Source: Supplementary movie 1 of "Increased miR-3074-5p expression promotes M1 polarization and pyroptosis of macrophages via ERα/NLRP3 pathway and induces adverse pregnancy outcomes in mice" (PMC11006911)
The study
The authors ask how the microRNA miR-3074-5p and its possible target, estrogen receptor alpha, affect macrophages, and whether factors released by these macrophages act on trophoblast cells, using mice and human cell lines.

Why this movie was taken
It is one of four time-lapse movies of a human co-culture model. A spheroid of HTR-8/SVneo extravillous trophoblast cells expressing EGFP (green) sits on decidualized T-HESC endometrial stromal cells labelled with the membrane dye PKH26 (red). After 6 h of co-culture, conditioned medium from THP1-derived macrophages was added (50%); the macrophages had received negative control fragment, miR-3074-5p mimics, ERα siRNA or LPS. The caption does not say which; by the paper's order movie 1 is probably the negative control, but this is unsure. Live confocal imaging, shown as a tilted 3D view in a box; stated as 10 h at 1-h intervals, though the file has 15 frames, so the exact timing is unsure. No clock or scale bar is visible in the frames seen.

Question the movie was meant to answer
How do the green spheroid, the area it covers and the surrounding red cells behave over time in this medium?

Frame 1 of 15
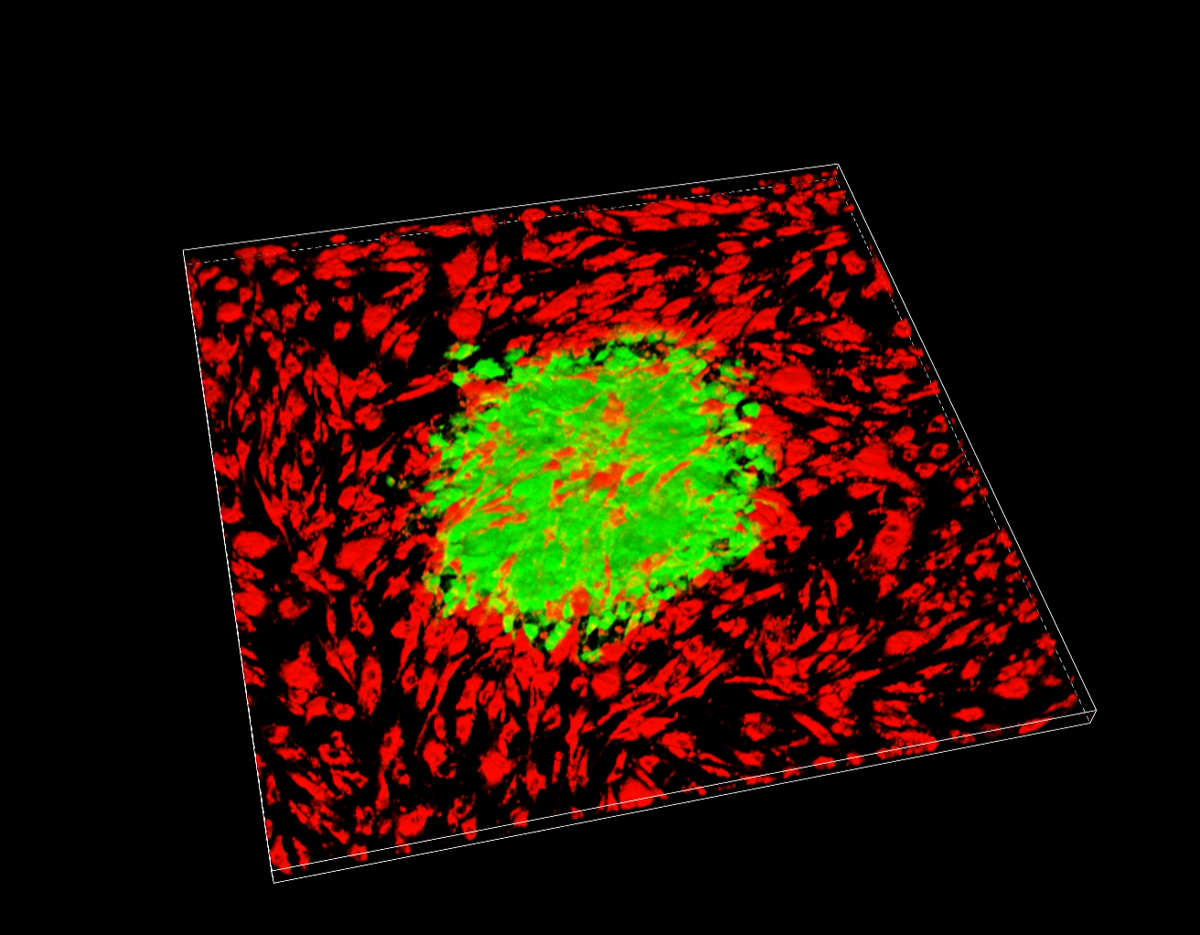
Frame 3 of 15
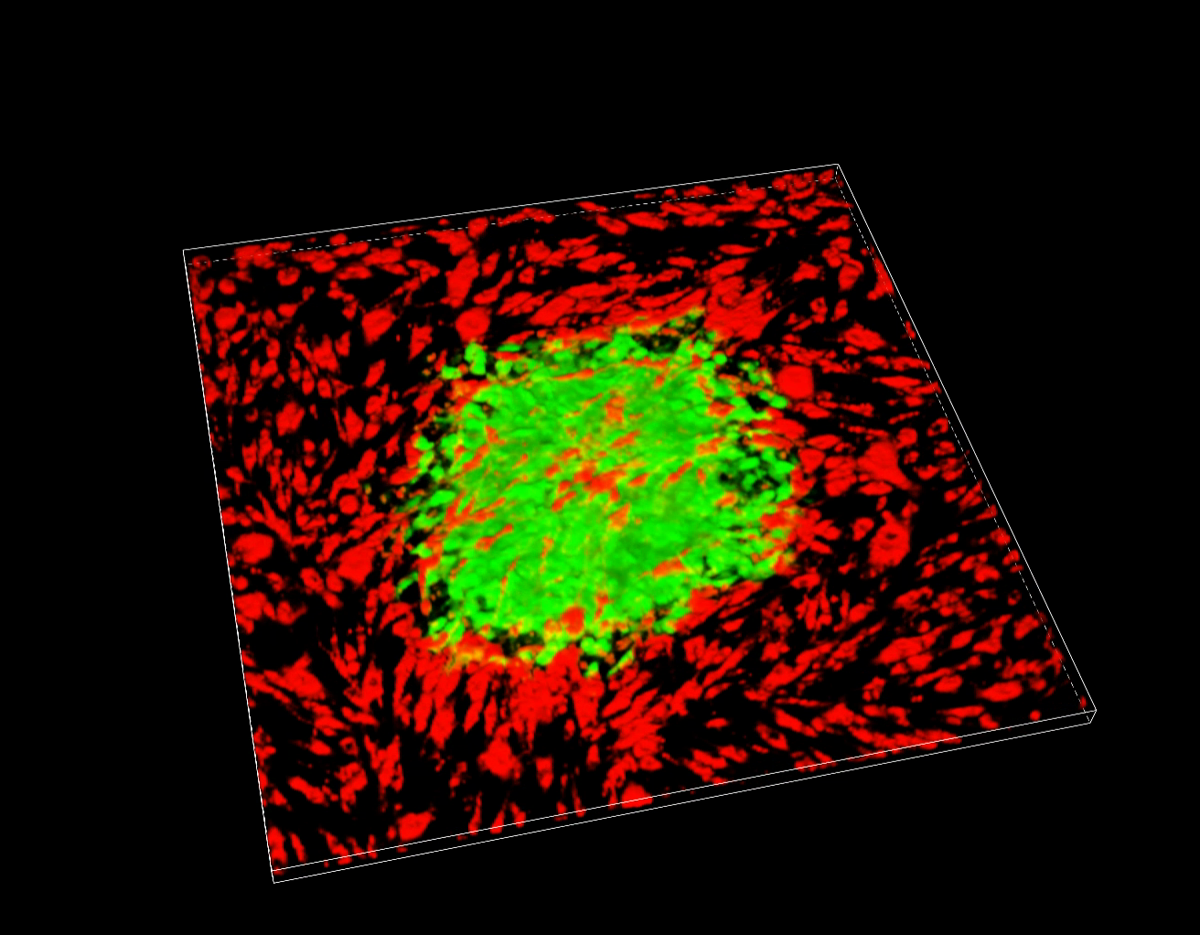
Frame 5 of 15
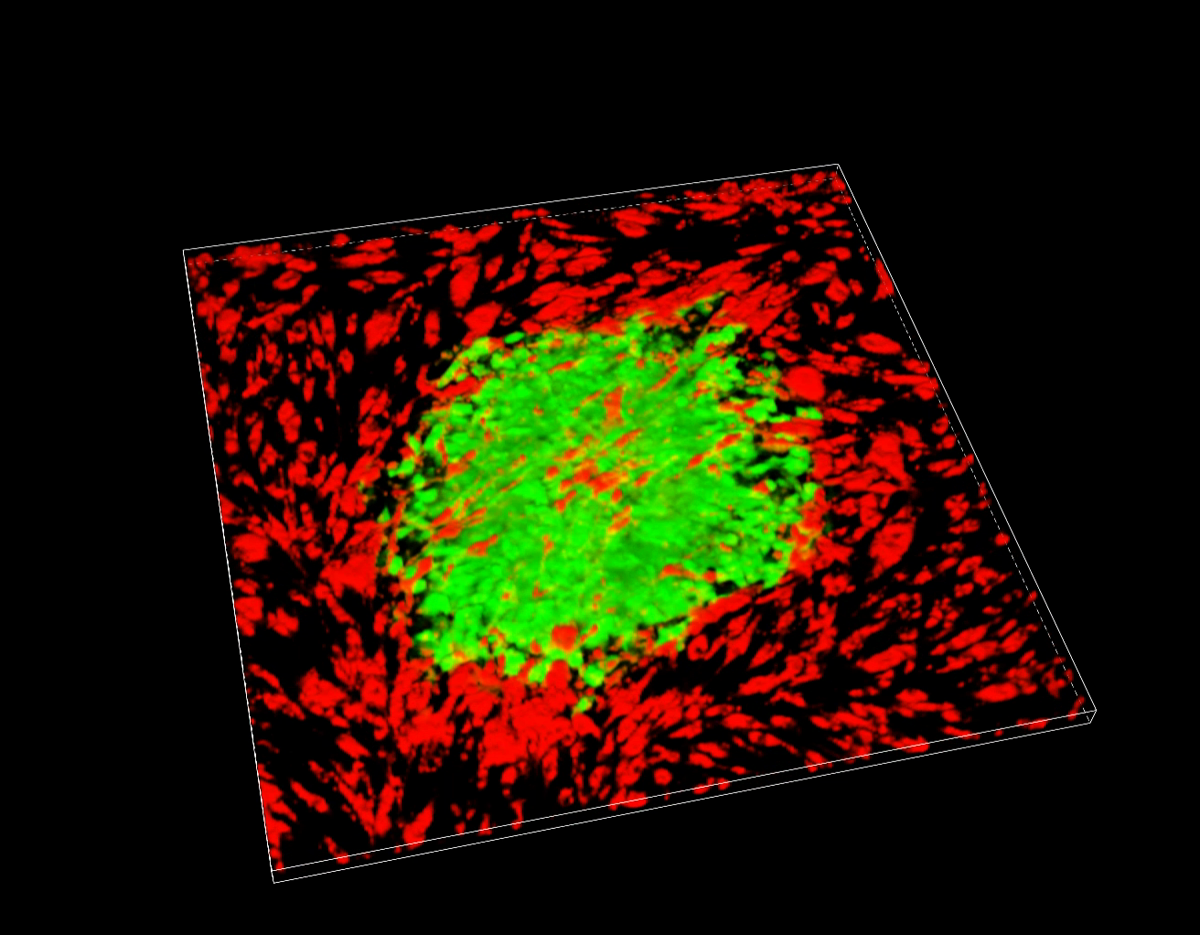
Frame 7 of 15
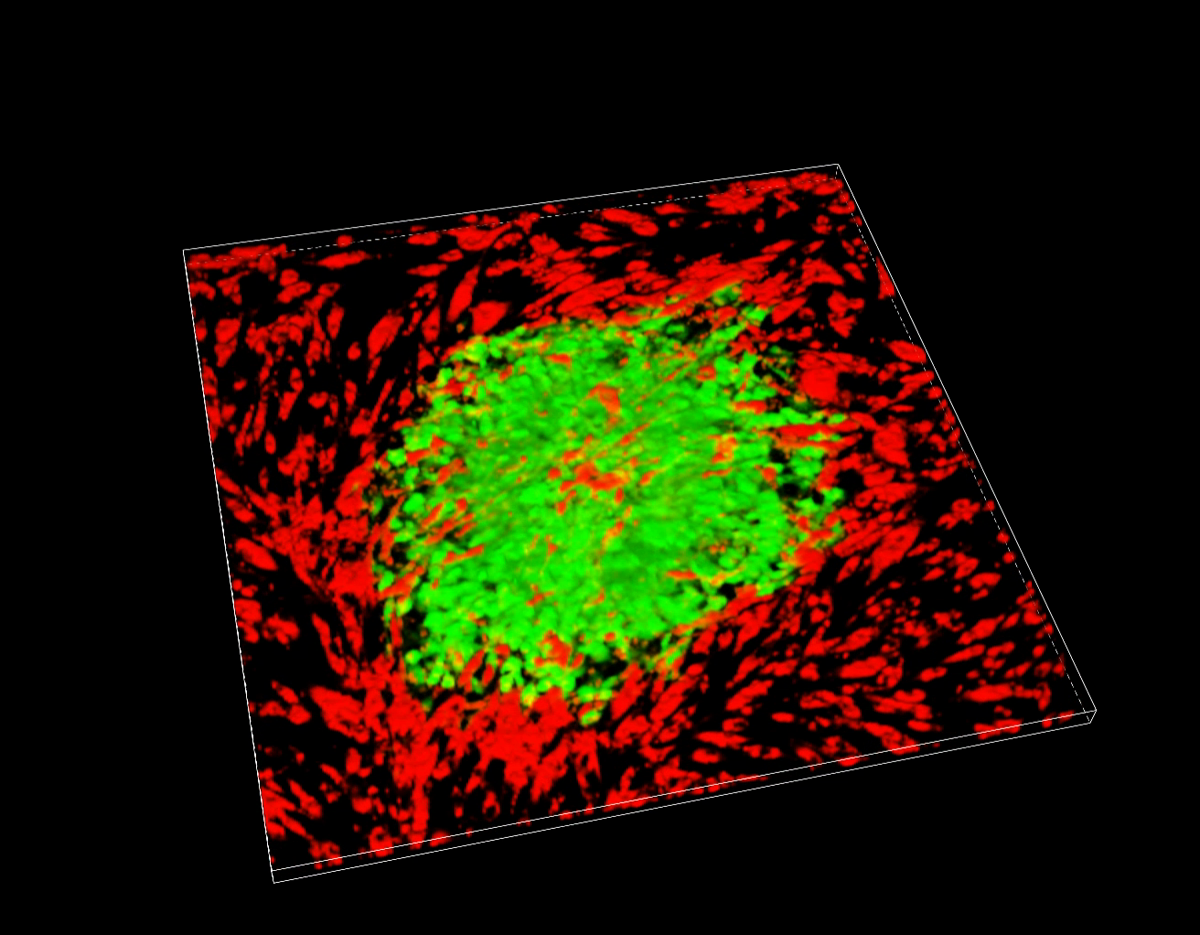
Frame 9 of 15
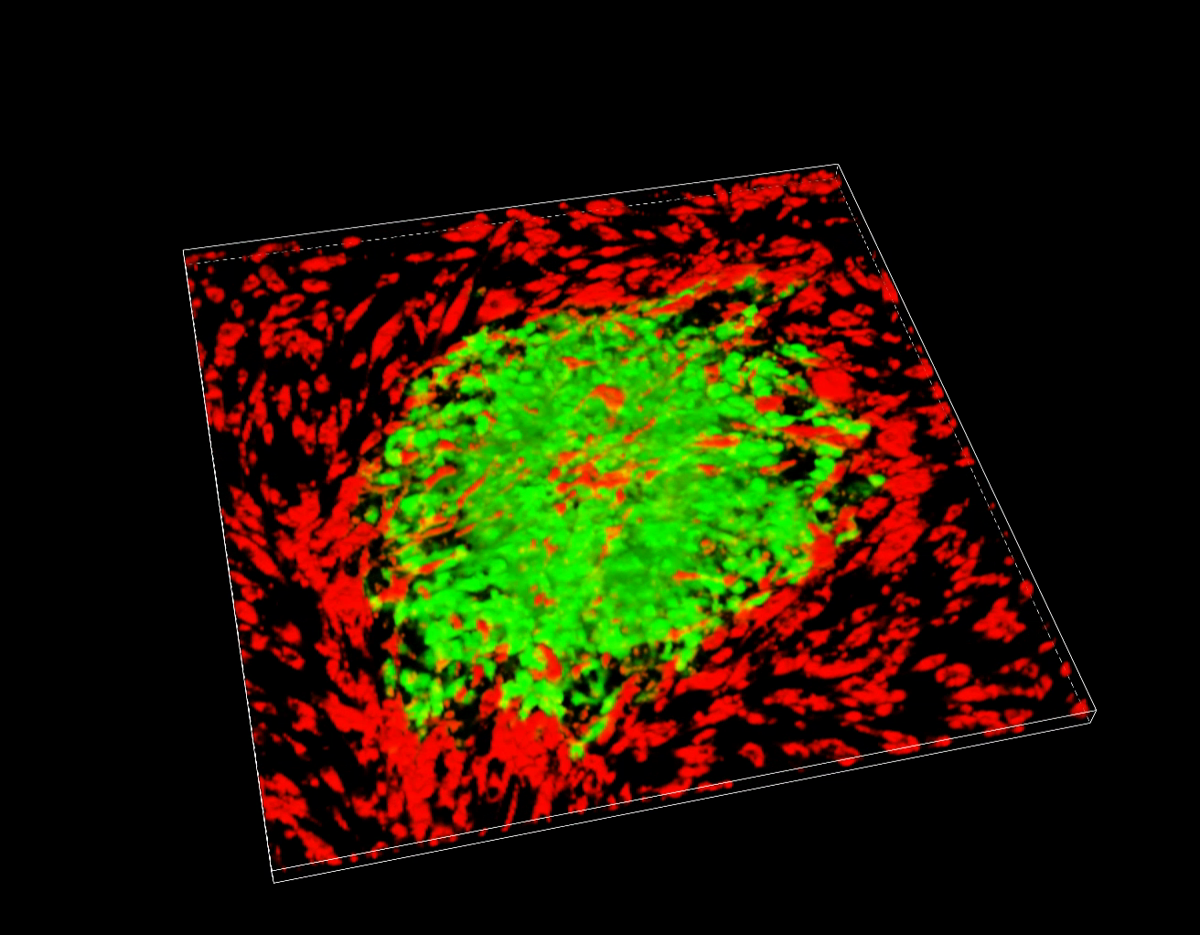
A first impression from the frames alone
Starting stromal orientation forecasts where trophoblasts later advance. At frame 1, stromal cells lie end-on to some rim sectors and parallel to others. The end-on sectors (near border, flank) later advance farthest, as tapered strands between the stromal cells. Sectors facing parallel stroma stay smooth and slow. The earlier analysis gave a rank correlation of about 0.7 over 12 sectors. The orientation comes before the advance, so the stroma may act as a map of routes and barriers (inference). Contact guidance is established in other cell types. Decidual texture as a predictor of trophoblast entry is not raised in the background. Neighbouring sectors are not independent, and this is one spheroid.

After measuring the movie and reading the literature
Stromal cell alignment predicts where trophoblasts spread
In 4 of 4 movies (four spheroids), placental-type cells later spread farther where the neighbouring uterine stromal cells pointed outward at the start, but the effect is moderate and whether the stroma steers the spreading was not tested.

Cause is not tested here: every movie begins about six hours after contact, with no imposed alignment and no block of stromal movement. What is seen is a forecast.

The trophoblast spheroid does not spread evenly. I flattened each tilted view, measured how the red stromal cells lie relative to the rim in frame 1, and compared this with each sector's advance by frame 15. The rank correlation over 12 sectors is positive in 4 of 4 movies: 0.63 in the main movie, then 0.82, 0.76 and 0.55. Neighbouring sectors are not independent, so I used circular shifts as the null; no single movie is decisive, but together they give p of about 0.0001. Other sector borders lower the mean to 0.52-0.64 and the main movie to as little as 0.29. One movie's stroma paired with another's advance averages zero, although single pairs reach 0.62; the true pairing is the best of the 24 possible. Rotated texture gives no consistent link.

The size is moderate: sectors facing the most end-on stroma advance 1.2 to 1.7 times farther. The described contrast between interdigitated and smooth borders was not confirmed.

Is the stroma a map? For: stroma 100-240 px away predicts in 3 of 4 movies, frame-1 alignment predicts the late half on average, and starting radius and red density add nothing in the pooled model. Against: in movie 4 distant stroma and the late half fail, stroma just beyond the final front predicts only 0.38, and alignment updated at frame 8 predicts only 0.41. Two rivals remain. The spheroid may have combed the stroma beforehand; decidual cells are reported to orient actin toward a trophoblast spheroid, and starting shape follows alignment in three movies. Stroma also moves: its outward flow correlates with alignment and advance and shares the effect, 0.47 for alignment and 0.37 for flow, though movie 2 shows no flow link. I put guidance by texture at about 50%.

The source paper measures total area and does not discuss direction. The nearest paper opened confronts HTR8 trophoblasts with decidual fibroblasts aligned end-on by nanoridges; another puts HTR8 spheroids on anisotropic stroma. Clusters also elongate along aligned collagen. What is left as new is that natural alignment domains forecast local advance around these four spheroids: a new case of a known kind. The test is to image stroma before adding spheroids, on prealigned and unaligned layers, with stromal motility blocked in one arm.

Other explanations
1. The spheroid oriented the stroma during the first 6 h, and both reflect its own polarity. About 22%. For: alignment correlates with starting radius in 3 of 4 movies (mean 0.41), starting radius alone correlates with advance (0.36, p=0.02), and decidualized stromal cells are reported to orient actin toward a spheroid. Against: distant stroma predicts in 3 of 4; radius adds nothing to alignment in the pooled model; early advance does not clearly predict later turning.
2. Moving stroma carries or yields to the trophoblasts along its own axis. About 22%, compatible with guidance. For: flow correlates with advance in 3 of 4 movies (0.83, 0.78, 0.57) and shares the pooled effect. Against: movie 2 shows none (0.00) yet has the highest alignment correlation; flow is concurrent with advance, so it may be a consequence. Per-movie control for flow was not run.
3. Spheroid shape or stromal density alone. About 4%. Pooled betas near zero, but density correlates 0.66 in the main movie.
4. Perspective, rendering or sector-geometry artefact. About 2%. Mismatch averages 0.00 and rotated texture gives no consistent link, although single control values scatter widely.

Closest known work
Nearest: PMC9485834 (passages read). HTR8 invade decidual fibroblasts aligned by nanoridges orthogonal to the interface (ANSIA), and invasive forks are tracked. Same cell pairing and end-on geometry. Differs: alignment imposed by a grooved substrate; the passages read show no end-on versus parallel comparison. Left as new: natural, unpatterned domains forecasting local advance around one spheroid.
PMC12373941 (passages read): HTR8 spheroids on anisotropic endometrial fibroblast monolayers, undifferentiated or decidualized, over 72 h. Very close setup; tests decidualization, not local direction, in the passages read.
PMC10760762 (passages read): cell clusters elongate along aligned collagen; cites tumour spheroids in radial versus circumferential fibres. Same principle, other cells and matrix.
PMC3405140 (passages read): decidualized stromal actin orients toward a trophoblast spheroid; supports reverse causation.
PMC7340496 and PMC8832988: tried, not in the open collection. The original ANSIA paper (Novin 2021) was not opened and may contain the parallel comparison.

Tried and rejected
Tip measure contaminated by the white box outline, remade with edges removed. Starting radius, red density, perspective and sector geometry as sole explanations. Interdigitation or red pile-up at the front following alignment: neither found. A single global axis: advance and outer-stroma directions agree in movies 1-3 (124 and 131, 107 and 93, 90 and 100 degrees) but not in movie 4 (6 and 141 degrees), and the director beneath the spheroid matches only in movie 1. Optical flow recovered known shifts of 4, 8 and 12 px. Early- and late-advancing sectors are not simply the same ones (mean 0.06; -0.56 in movie 4).

